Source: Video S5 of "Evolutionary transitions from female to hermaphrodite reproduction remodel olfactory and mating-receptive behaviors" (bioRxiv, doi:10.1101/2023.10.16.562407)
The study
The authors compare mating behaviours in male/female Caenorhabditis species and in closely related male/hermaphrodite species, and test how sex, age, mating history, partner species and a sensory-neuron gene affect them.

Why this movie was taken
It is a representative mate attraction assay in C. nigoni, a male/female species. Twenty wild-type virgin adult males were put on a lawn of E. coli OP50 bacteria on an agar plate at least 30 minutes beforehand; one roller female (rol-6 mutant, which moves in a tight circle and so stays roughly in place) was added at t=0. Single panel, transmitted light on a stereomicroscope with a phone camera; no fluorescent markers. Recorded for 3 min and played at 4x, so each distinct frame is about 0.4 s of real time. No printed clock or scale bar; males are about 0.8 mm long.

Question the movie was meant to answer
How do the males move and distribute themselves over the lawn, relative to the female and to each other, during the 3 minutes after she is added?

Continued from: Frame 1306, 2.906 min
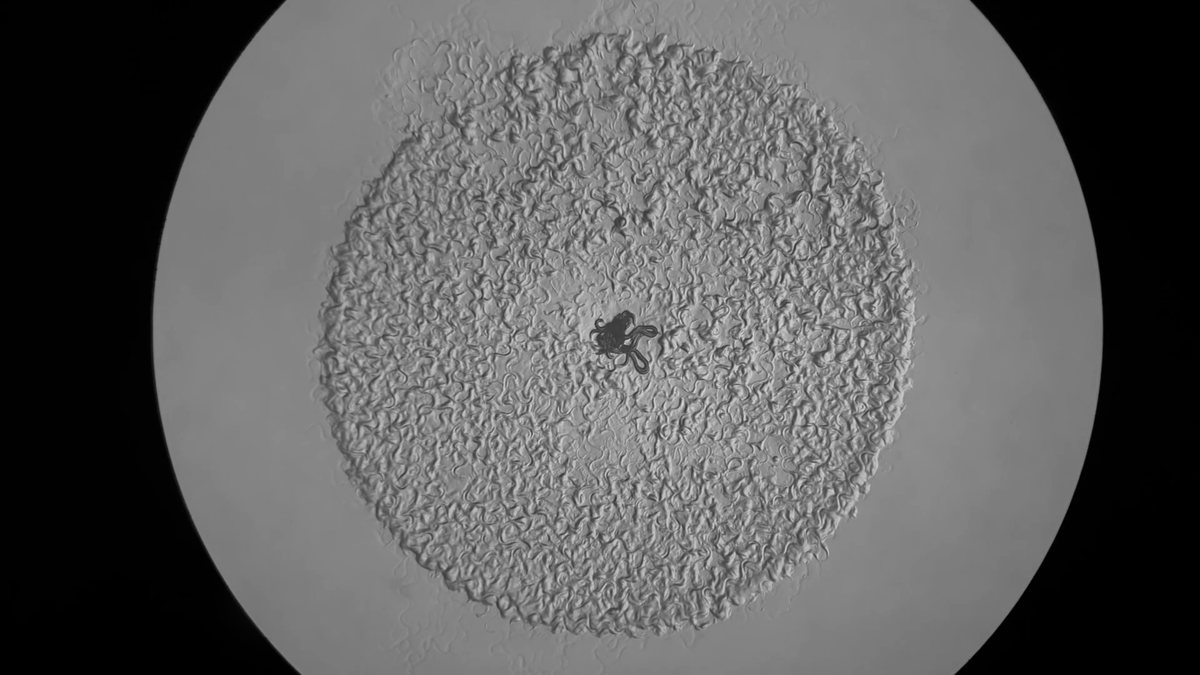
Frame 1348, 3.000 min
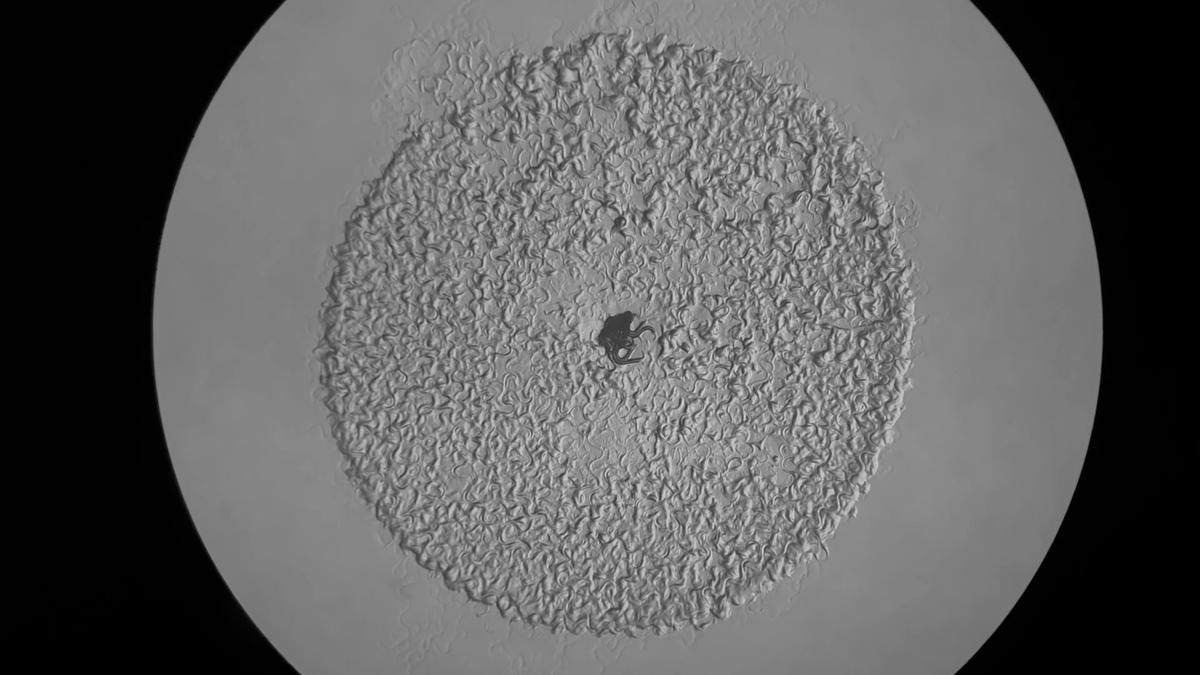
The female's group ends the 3 minutes still holding every visible male: none leaves in these last 5-6 s, and the rest of the lawn stays empty. The males remain active. The upper hairpin opens within about 2 s into a tapered, hooked projection, while the lower one shortens, swings in beneath the mass and opens by the end into a curved bundle with projecting tips. This corrects my earlier suggestion that both ends of these bodies were held: any such hold was brief. Strands stay parallel after the hairpins open, which fits males scanning along neighbours, probably with some help from water-film adhesion. Elsewhere, flank loops are drawn in and the core packs more solidly.

Overall, dispersed, partly clumped males converged from several directions within about 2 minutes and then stayed. That strongly suggests attraction to the female, with male-male contact probably reinforcing retention, but without a no-female comparison this movie cannot separate their contributions. Copulation remains hidden.

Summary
*C. nigoni* males must find a separate female. In related work, virgin females release volatile pheromone that *C. elegans* males detect with head AWA neurons and male-specific tail PHD neurons (PMC13013886), and contact then triggers scanning by the male tail. At 0 min the males are partly clumped: some at one lawn edge, some in a knot nearer the female, and at least one alone on the far side. The first touches her within about 10 s, and two or three are on her by 0.24 min. Around half a dozen have gathered by 0.53 min as the nearby knot empties. Males held in the edge knot follow, two of them after pausing entangled at the old knot site, leaving one outside by 1.50 min. He approaches directly but slowly, coils just short of the group, and joins by about 2.12 min. No visible male then leaves through 3.00 min, although the group keeps packing, looping and extending bodies. Chemotaxis probably brings males in, while contact with the female and other males probably helps hold them. Neither the cue nor copulation can be seen.

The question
The males move from scattered, partly clumped positions to a single group around the female, and stay there. The movie answers this distribution question clearly. At 0.00 min none touches her; by 1.01 min a large cluster surrounds her with six males visible outside; from 1.50 to 1.98 min one remains outside; at 2.12 min he has reached the group; and at 3.00 min no visible male is elsewhere. Males also contact each other, early away from her and later within her group. The cause is answered only partly: arrival from several directions strongly suggests distance attraction, but there is no no-female control, overlap prevents counting all twenty, and contacts inside the group are hidden.

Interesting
1. Male–male contact goes with delayed mate search without preventing it. Males from both knots, including a pair that paused entangled on the way in, later reach the female. Her cue may compete with contact signals from males, but the edge males also started further away. The delay is clear, its cause uncertain. Test: track identified males with and without a female, comparing release times from male contacts.

2. The last male closes almost all of his distance directly, at about 0.08 body lengths per second, then coils about a tenth of a body length from the group for roughly 10 s (about 1.9–2.0 min) before entering. He might be resampling a broad odour source or pressing his tail on himself. The pause is certain, the explanation weak and from one male. Test: film at higher magnification with head and tail marked, and check whether coiling recurs near point odour sources.

3. The group keeps its members while reorganising within seconds, often as parallel bundles. Males may hold one another through misdirected scanning, with water-film adhesion helping. In the companion movie (Video S4), females also gather into a dense knot around one male, so a knot of followers does not need male tail scanning. Retention is clear, the mechanism uncertain. Test: remove the female from a formed group, ablate tail rays, or vary agar moisture.

